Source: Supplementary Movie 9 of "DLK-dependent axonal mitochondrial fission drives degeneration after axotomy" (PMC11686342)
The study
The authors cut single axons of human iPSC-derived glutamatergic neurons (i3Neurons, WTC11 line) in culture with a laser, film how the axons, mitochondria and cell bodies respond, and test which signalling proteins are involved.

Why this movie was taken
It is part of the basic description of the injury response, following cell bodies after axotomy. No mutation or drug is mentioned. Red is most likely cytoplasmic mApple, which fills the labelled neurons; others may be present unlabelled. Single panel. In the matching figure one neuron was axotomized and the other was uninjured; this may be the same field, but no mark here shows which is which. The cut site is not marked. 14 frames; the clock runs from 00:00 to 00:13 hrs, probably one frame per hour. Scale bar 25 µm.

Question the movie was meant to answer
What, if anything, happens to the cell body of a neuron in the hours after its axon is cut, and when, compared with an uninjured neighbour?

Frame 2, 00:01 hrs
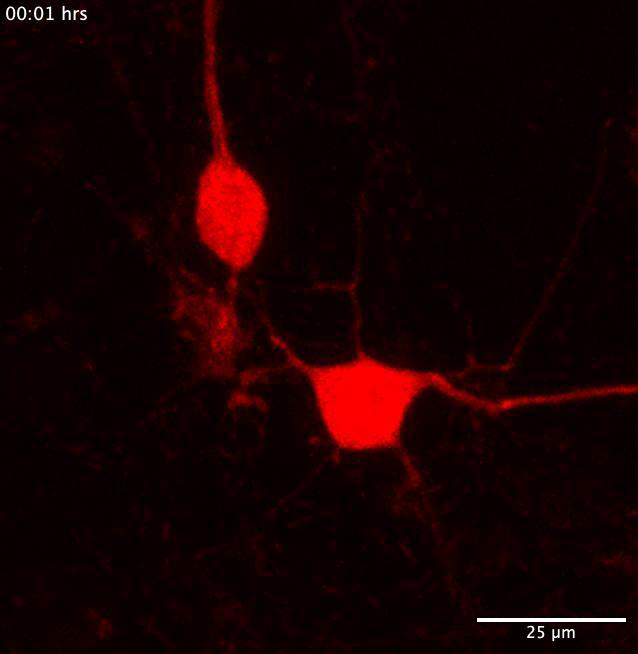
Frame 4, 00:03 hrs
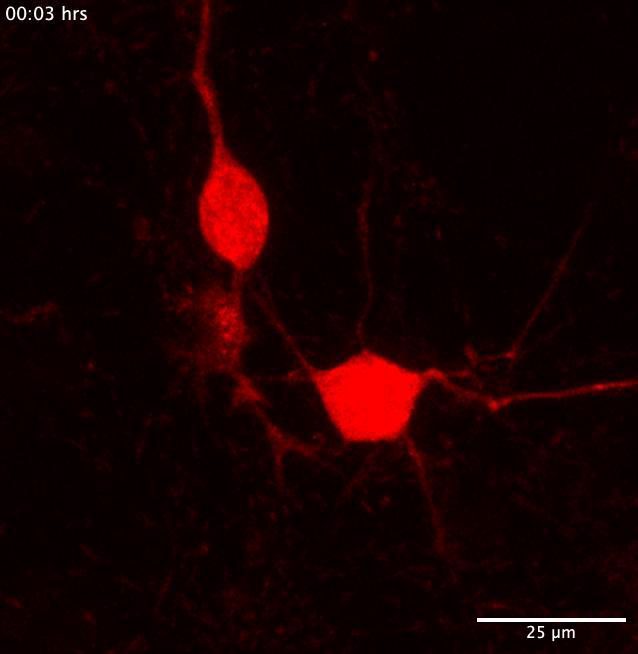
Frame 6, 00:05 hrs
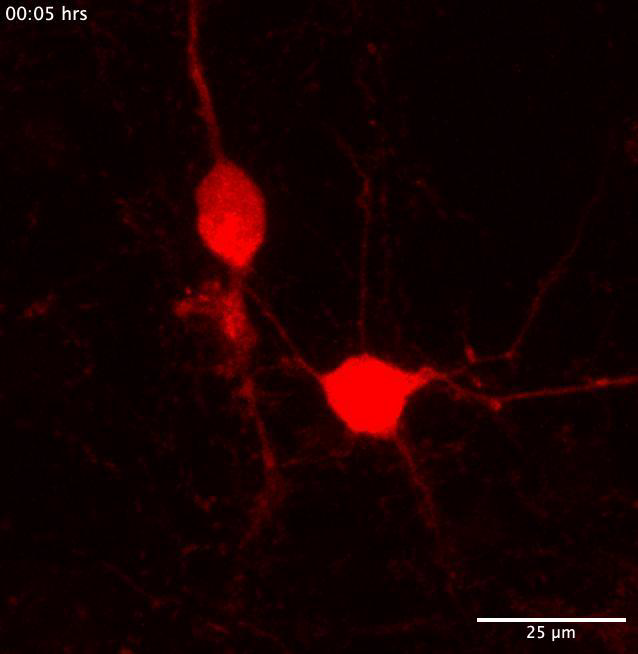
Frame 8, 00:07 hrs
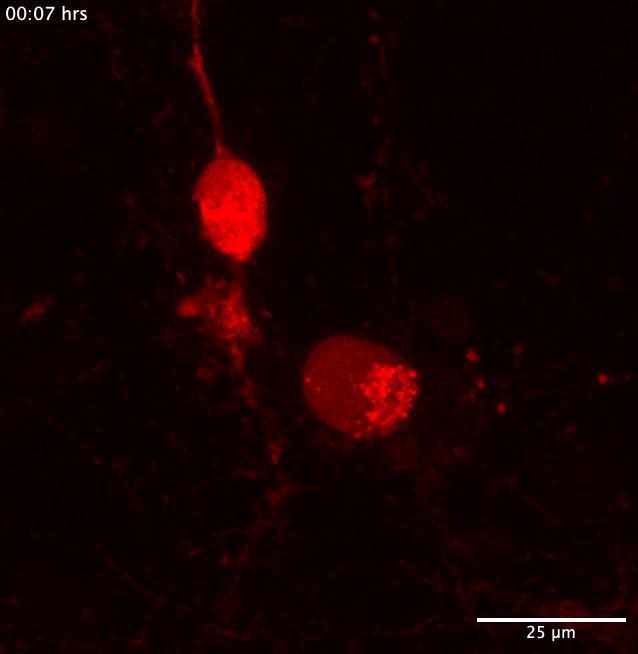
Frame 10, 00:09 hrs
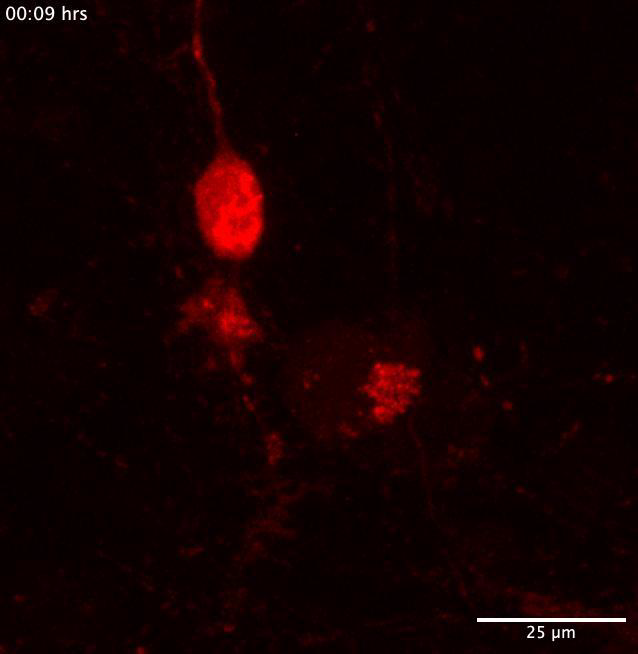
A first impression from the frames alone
The thick process may fail close to the soma before the soma dies. Seen: the stretch between the soma's tapered cone and the first bend is thick at the start, thin by frame 4, and weak or interrupted in frames 5-7. Beyond the bend the process stays a continuous, beaded line until frame 7 and is gone in frame 8. So the loss looks focal and proximal, before the soma leaks, and does not look like die-back from a distant end. Known: the proximal axon holds the initial segment, whose cytoskeleton calpain can break down after injury. Inference: the soma may be functionally disconnected from its axon before it commits to death. Part of the gap could be the process leaving the focal plane.

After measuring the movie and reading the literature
Cut neuron's main process thins everywhere before death
In the one cut neuron filmed, the main process fades along all of its visible length for about six hours before the cell body dies; the stretch beside the cell body is only slightly worse and still traceable one hour before death, and an uninjured neighbour shows a stronger fading beside its own cell body.

The first reader proposed that the cut neuron's thick process fails focally beside the soma while the rest survives. In the one injured neuron available, the thinning is real, but a focal break before death is not supported.

The tests that would decide it, a z-stack, an initial-segment marker, photobleaching and a second cell, are not in these files. What can be measured goes mostly against the claim.

The angular cell is the axotomized one (Fig. 1n); its soma leaks at frame 8. Dye between cone and bend falls from 826 to 388 by frame 4 and 179 by frame 7; at 9-16 µm beyond the bend it falls from 753 to 505 to 286. The proximal-to-distal ratio goes 1.05, 0.94, 0.89, 0.74, 0.94, 1.00, 0.79. The dips at frames 4 and 7 favour the first reader; the return to parity at frames 5-6 does not. Part of the visual contrast comes from bright beads that sit on mitochondria.

The stretch was described as weak or interrupted in frames 5-7. Weak is right. Against equally treated off-path traces it stays above background through frame 7 (weakest peak 16, off-path minima at most 2). A less careful comparison in a check had left a break at frame 7 open. At frame 7 other neurites fail too: the upward one falls to its post-death level and the upper-left one breaks up by eye.

The uninjured neighbour, measured the same way, shows a stronger soma-first loss: its ratio falls from 1.08 to 0.46 by frame 8, while its soma keeps its fill to frame 14. Near-soma dimming here is thus not specific to the cut cell; focus or geometry could contribute. This control is imperfect, because by frame 14 the neighbour's process is down to about a third throughout and its soma is smaller.

Movie 7 shows that the tracing detects die-back from a cut end. No such front crosses the 22 µm in view here, which counts against my reading, but hourly frames could miss it.

The source paper already reports retrograde degeneration of the soma-attached axon followed by soma death. Its soma panels are endpoints (Figs 1n, 5, 7, S4), so the hours between are shown only in the movie. What remains new is a small, inconsistent proximal excess in one cell. Calpain, the initial segment and functional disconnection are untested.

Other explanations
1. Focus, geometry or another injury-independent change at the soma exit (about 17% as main cause; likely contributor to the dips). For: in 1 of 1 uninjured neighbours, measured identically, the ratio falls further, 1.08 to 0.46 by frame 8 (2-4.5 µm down to 0.32, 12-14.5 µm up to 1.30, 14.5-17 µm 0.88), yet its soma keeps its fill to frame 14. Against: the injured process also narrows and beads far from the soma. The neighbour is an imperfect control: by frame 14 its process is down to 0.26-0.39 everywhere and its soma area falls from 184 to 131 µm², so it may be declining itself.
2. Focal proximal disconnection by calpain at the initial segment (about 5%). For: dips at frames 4 and 7. Against: unbroken to frame 7, distal loss nearly in step, stronger bias in the neighbour, cell-wide failure at frame 7. Mechanism untested.
3. Bleaching or display scaling (about 3%). Background median stays 12 through frame 10 and neighbour soma mean falls 200 to 192 by frame 8, against a 45-75% fall along the injured process by frame 7. Soma saturation makes the soma figure a weak test.

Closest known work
PMC11686342 (source, opened): nearest. Same neuron and sequence, axon degeneration reaching the soma before death. Left over: only hour-by-hour dye along the last ~30 µm in one cell.
PMC9915495 (preprint, opened): same statements.
PMC6494423 (opened): early axonal spectrin-lattice loss before caspase activation in trophic-deprived mouse sensory axons; different trigger, no focal break.
PMC7366827 (opened): initial segment slows soluble protein exchange, so a dye difference need not mean a break.
PMC4928318, PMC5465457 (openings only): initial-segment disruption in other conditions.
A 2009 report on calpain and the initial segment is remembered, not retrieved: a lead only.

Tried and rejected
Fixed x-windows replaced by bend-aligned distance because the field shifts 15-20 px between frames 1 and 2. The first off-path comparison was not recentred and suggested a possible break at frame 7; the matched null reverses that. Upper-left neurite scan did not drop even after the neurite was gone at frame 8, since its window holds other signal; discarded and judged by eye. Frame 8 ratios ignored (debris and soma edge). Movie 7 as positive control: near-cut signal 660 to 181 by 30 min, windows 350 µm and more away fall about 15-27%, so the tracing detects a gradient.

